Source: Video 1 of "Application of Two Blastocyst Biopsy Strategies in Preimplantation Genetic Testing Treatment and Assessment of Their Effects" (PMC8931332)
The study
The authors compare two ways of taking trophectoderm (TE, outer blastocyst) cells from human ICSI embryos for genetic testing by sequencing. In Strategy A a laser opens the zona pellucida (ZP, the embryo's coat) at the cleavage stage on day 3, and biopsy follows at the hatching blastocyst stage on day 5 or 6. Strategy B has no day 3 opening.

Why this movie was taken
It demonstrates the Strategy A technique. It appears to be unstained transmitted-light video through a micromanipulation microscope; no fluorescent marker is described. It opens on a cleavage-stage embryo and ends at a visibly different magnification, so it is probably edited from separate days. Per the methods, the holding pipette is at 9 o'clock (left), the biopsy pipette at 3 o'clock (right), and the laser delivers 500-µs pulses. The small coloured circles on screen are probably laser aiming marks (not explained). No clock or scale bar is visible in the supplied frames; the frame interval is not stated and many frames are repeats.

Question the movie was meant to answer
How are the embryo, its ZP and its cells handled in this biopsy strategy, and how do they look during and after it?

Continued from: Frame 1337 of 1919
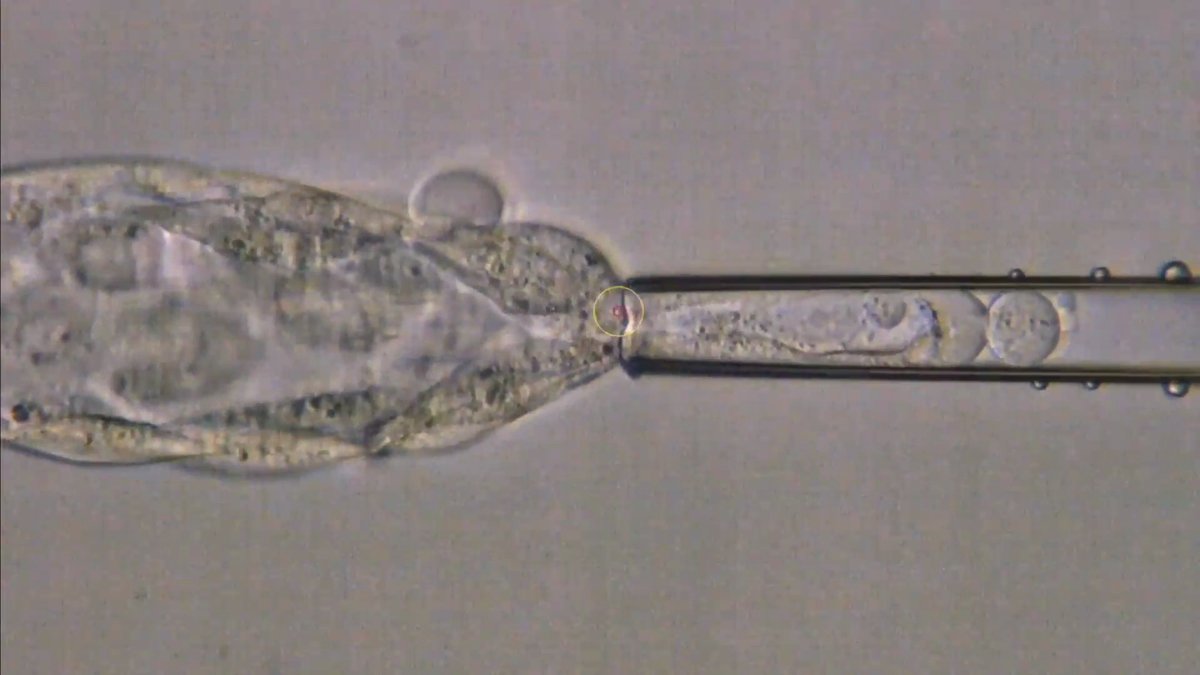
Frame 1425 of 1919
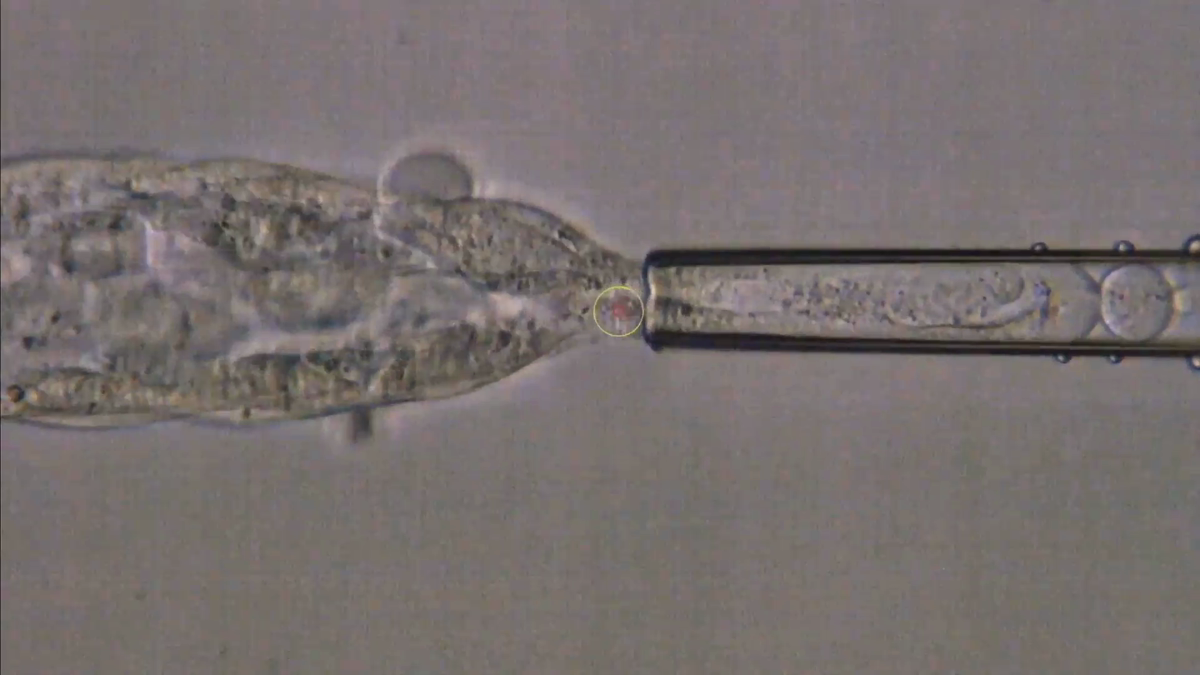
The trophectoderm first slips further out of the pipette and is then drawn in deeper than before, still in one piece. The slide that had just begun continues until the tongue has lost about a quarter of its length, and a thick, unbroken neck of tissue is exposed outside the mouth. Within moments the tongue returns, then lengthens steadily to about a third beyond its starting length before easing back slightly as the mouth moves away from the lobe. Its rounded bodies keep their order throughout, and granular tissue now fills the mouth behind the pale stretch, suggesting that new tissue was added as well as stretched. Easing and renewing the suction is the likely cause.

A granular bridge is again exposed outside the mouth, continuous and lying under the aim. This supports the earlier reading that it had not been cut. Junctions and their linked cytoskeleton probably carry the load, so cells yield before they separate. Stretching the bridge would leave its cell contacts easier to cut by laser or pulling, but no severing is visible.

The lobe narrows further, by about a tenth, and the plump cell beside the mouth is drawn into the taper, fitting axial pull plus some continued deflation. The probable bleb does not clearly grow or shrink.

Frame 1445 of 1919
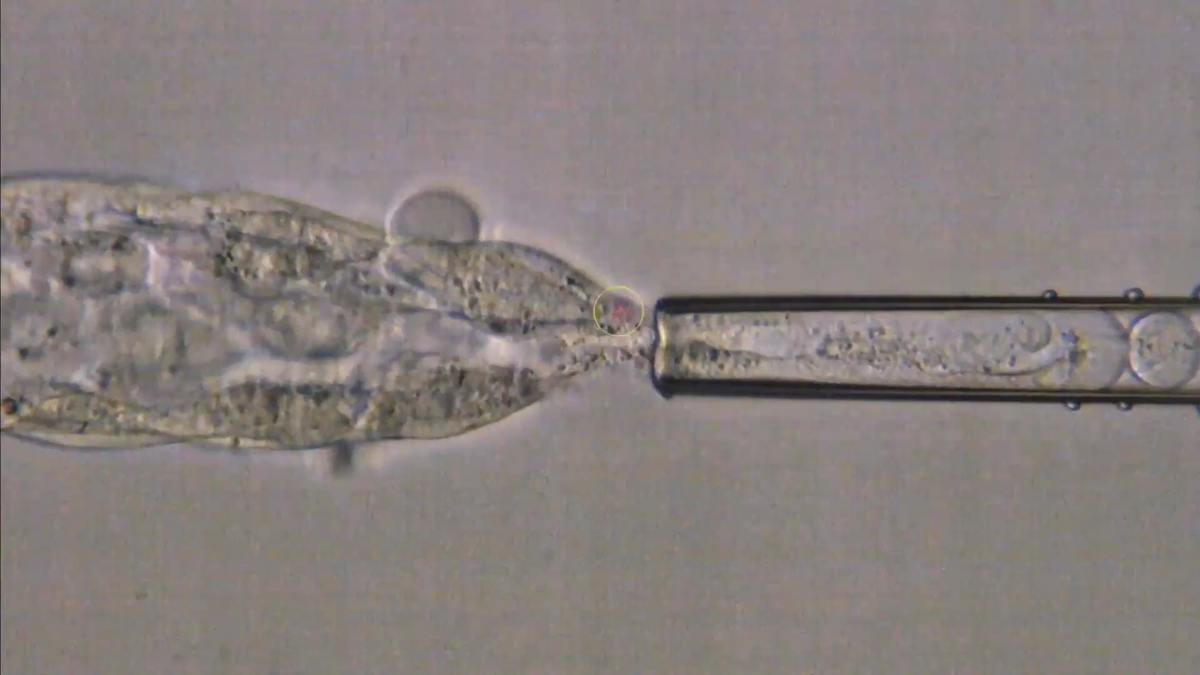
The trophectoderm bridge becomes thinner without growing longer, so it is probably being weakened where the cells are held taut. At first it stays wide and granular under the aim. It then turns paler, and when the embryo and pipette shift together, the aim comes to rest on the bridge's flank beside the plump cell. That cell now tapers to a tip there, and only a slender granular strand reaches the pipette, roughly half the earlier width.

The distance from lobe to mouth hardly changes, so stretching alone explains this poorly. A likely cause is one or more laser pulses disrupting membranes and junctions at the aim, letting cut or loosened edges recoil. No pulse is visible, though, and rotation or refocusing could contribute.

The strand is still continuous, so the sample is not free. The tongue keeps its length and order, and the lobe its width, so neither aspiration nor deflation has visibly advanced.

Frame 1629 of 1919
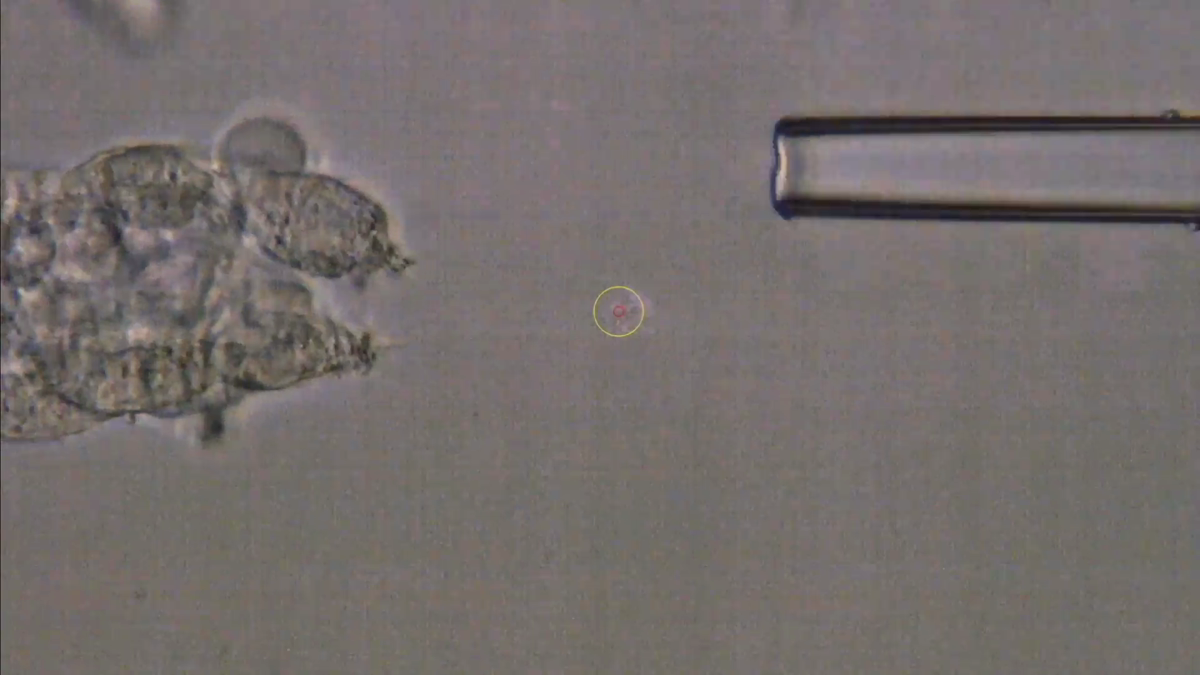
The trophectoderm sample is now severed, and the remaining epithelium recoils with its wall open. The sample first slides back by about a third, paying out a long granular cord from the plump cell, and is drawn in again: the thinned bridge still carries load. It then gives way in steps. The far flank frees and leaves a stub, a last granular strand holds the plump cell to the sample, and then a clear gap appears. Dark granules collect at the aim and the cut tips stay ragged, which fits cytoplasm and junctions disrupted by laser heat; in clinical practice pulses are aimed at cell junctions stretched by the pull (PMC11854799). No pulse is visible, however, and pulling could have finished the break.

Freed from axial tension, the lobe shortens and widens by roughly a sixth, and the two edge cells become plumper, parting around what is probably the cavity's open end. Without a sealed wall, the blastocyst cannot hold pressure. In one clinical series, no biopsied blastocyst re-expanded within an hour, but few were still collapsed after three to four and a half hours (PMC5628850); no closure is seen here.

Once free, the sample vanishes from the pipette's mouth, probably sucked deeper into the bore. The pipette leaves the view and returns empty, and a pale body with a rounded end seen nearby may be the released sample. The probable bleb persists at about the same size.

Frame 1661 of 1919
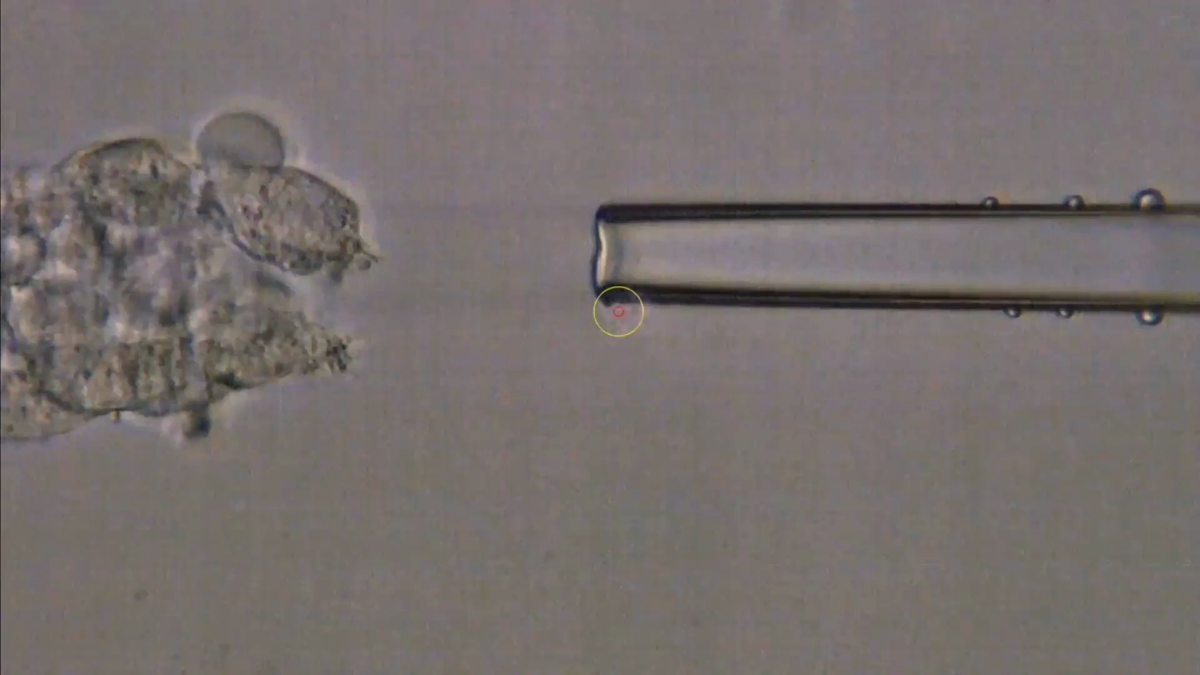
The cut trophectoderm stays open, with no sign of wound closure over this short interval. The two edge cells remain plump and separate, with ragged, granular tips, and the embryo mainly shifts slightly as a whole. The upper edge cell may be a little shorter and blunter, which would fit residual recoil, but a small focus change could explain it. Most of the elastic recoil was therefore probably over soon after severing. Closing the gap would need slower cell work: actomyosin contraction or spreading, new junctions between the cut edges, and then renewed fluid pumping to refill the cavity.

The probable bleb keeps its size and smooth outline, neither swelling to rupture nor retracting, and its cell's viability remains uncertain. The remaining cells show no spreading lysis.

The biopsy pipette returns toward the wound but stops short of it, still empty, so no further trophectoderm is being taken. The fate of the severed sample cannot be followed here.

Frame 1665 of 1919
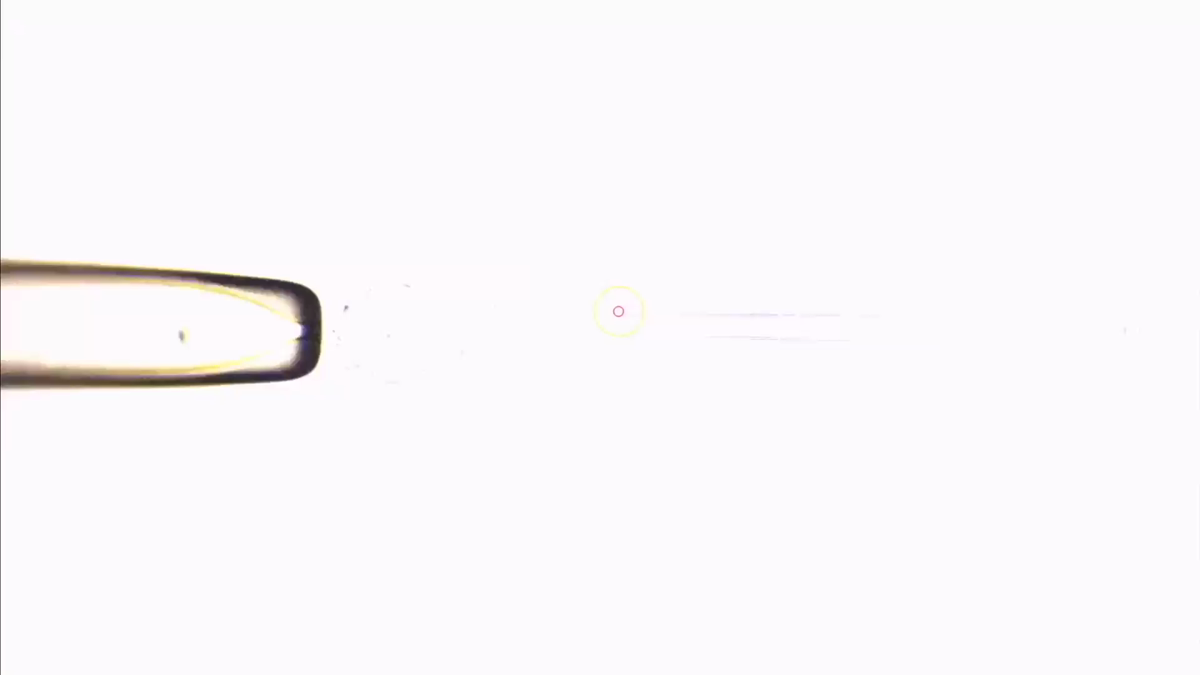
The blastocyst cannot be assessed here. The movie cuts to a much brighter, lower-magnification view of the holding pipette, with no recognisable embryo or sample, so this is a change of scene and not collapse or lysis of the remaining trophectoderm.

Living embryo cells are nearly transparent and show mainly because membranes and granules bend light, so overexposure could erase them. A few dark specks just beyond the holding pipette's narrow mouth may be the densest points of a washed-out embryo or its adherent remnants, but could equally be loose debris. Faint parallel lines farther along are probably the biopsy pipette, equally bleached.

The cut removes any continuous link to the open epithelium seen just before. Whether its edges have begun to close, whether the probable bleb persists, and where the severed cells went all remain unknown, and a later embryo may be a different one or the same one after an unknown interval.

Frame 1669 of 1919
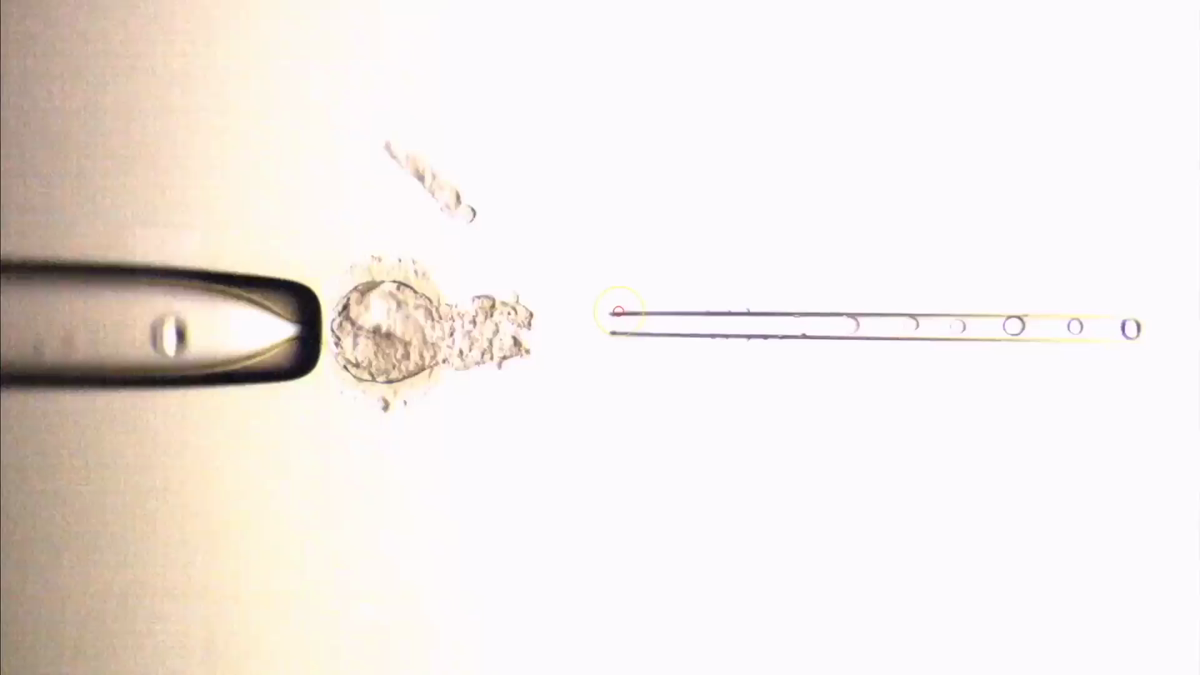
The blastocyst and its severed trophectoderm sample now lie side by side, as the exposure recovers and shows that the earlier specks were the densest points of this embryo. The herniated lobe is crumpled and narrower than the part still inside the zona, and its free end splits into two ragged tips. That matches the two parted edge cells, so this is probably the same embryo with its wall still open and unable to hold pressure. The enclosed part stays rounded and has a clear area, perhaps residual cavity, but inner cell mass cannot be identified.

The detached rod is probably the sample, with its rounded body at one end; its release can now be inferred, though it was not seen. It is about as wide as the pipette's bore and still elongated, suggesting that junctions hold the cells together and that the tissue has not relaxed from its moulded shape. Coherence does not prove viability, but keeping the cells together helps collect their DNA for sequencing.

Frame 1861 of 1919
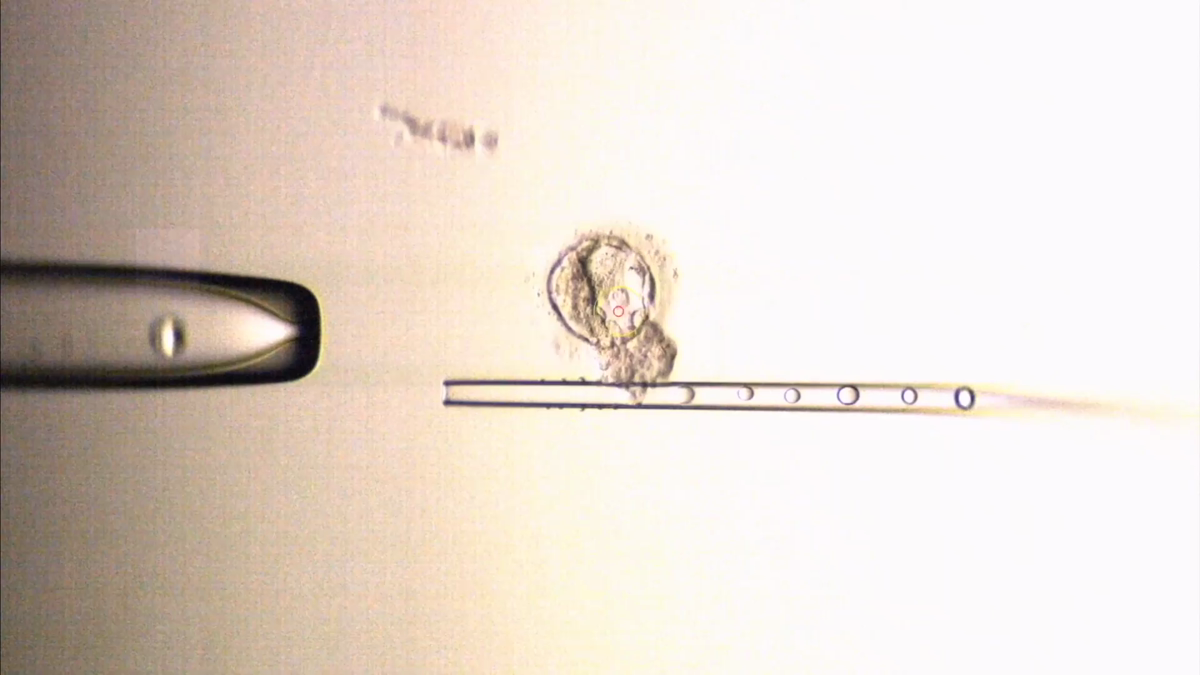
The biopsied blastocyst leaves the holding pipette and turns as a single body, so the cells around the neck still join the herniated trophectoderm to the part inside the zona. It sits still at first, then moves and rotates beside the biopsy pipette, probably pushed or rolled by it.

A dense, granular mass inside the zona turns with the embryo and keeps its place to one side of the clear area, away from the neck. This makes it a better candidate for inner cell mass, although collapsed trophectoderm could look similar. The clear area persists, perhaps as fluid retained behind a collapsed neck, or as space held open by the zona.

The free lobe remains crumpled, without re-expansion. Its two tips become hard to separate, but rotation and blur explain this as well as closure would. The probable sample tilts and loses focus yet stays in one piece, as expected if its junctions still hold.

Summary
A zona pellucida encloses about eight round, uncompacted blastomeres at frame 121, after a card announcing laser drilling on day 3. The aim crosses the coat repeatedly through frame 721, facing fluid between blastomeres. Only where it passes, the zona thins, its inner border shifts outward and a narrow cleft interrupts that border (from about 300); no pulse, proven full-depth hole or gross cell injury is visible. A title card (725) skips to the blastocyst stage, when fluid pumped across a tight-junction-sealed trophectoderm normally drives expansion.

By 845 the trophectoderm has herniated through a narrow gap as a thin-walled, fluid-filled lobe carrying a small pale sphere. By 1273 suction draws it into the biopsy pipette; the lobe narrows abruptly by about a fifth, then slowly to nearly a third, as its wall thickens, fitting a leak and elastic recoil. The tissue twice slides partly out and is drawn in again without breaking (1337–1425 and 1445–1629), its bridge thins (1445), then it parts stepwise by 1629, leaving two plump, ragged edge cells. Laser heat probably helped, though pulling could have finished it. No closure follows by 1661. In a lower-magnification view (1669–1861), what is probably the same blastocyst, still crumpled, lies beside a coherent rod, probably the sample.

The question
The movie answers this partly. Handling is clear: the zona is drilled beside the blastomeres (121–721), trophectoderm outside the zona is held and aspirated (845–1425), and the bridge is cut or torn (1445–1629). Cells look intact at cleavage; during biopsy the trophectoderm stretches and deflates; afterwards the remaining lobe is open and crumpled while the sample stays in one piece (1669–1861). A dense mass inside the zona, away from the neck, may be inner cell mass (1861).

The movie does not show laser pulses, a proven full-depth zona hole, hatching, the sample leaving the pipette, resealing or viability. The cut at 725 leaves embryo identity unproven. Strategy B is filmed separately, and one embryo per strategy cannot compare outcomes.

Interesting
1. The herniated lobe deflates before the sample is severed (by 1273), while a clear area persists inside the zona (1669–1861). The neck may partition the cavity, although the zona could simply hold that space open. In the paper's Strategy B movie the blastocyst also collapses before its sample is cut, so early deflation is not special to herniation. Confidence: high for deflation, low for partitioning. Test: inject fluorescent dextran into one lobe and track leakage and transfer, with laser pulses logged.

2. A smooth, granule-poor sphere sits on the trophectoderm from 845, before the pipette touches it, and keeps about the same size through collapse and cutting (1661). It is therefore not a biopsy injury, and could be a stable bleb or an extruded fragment. Confidence: high that it precedes biopsy, low on its identity. Test: image membrane, actin, DNA and a viability dye on herniating blastocysts before biopsy.

3. The stretched trophectoderm slides back as a unit by about a quarter (by 1349) and later a third (by 1497), and the probable sample stays elongated after release (1669–1861). Junctions may hold while the cytoskeleton yields plastically. Confidence: moderate for cohesion, low for plasticity. Test: use micropipette aspiration and release on donated research embryos, with E-cadherin and actin imaging.

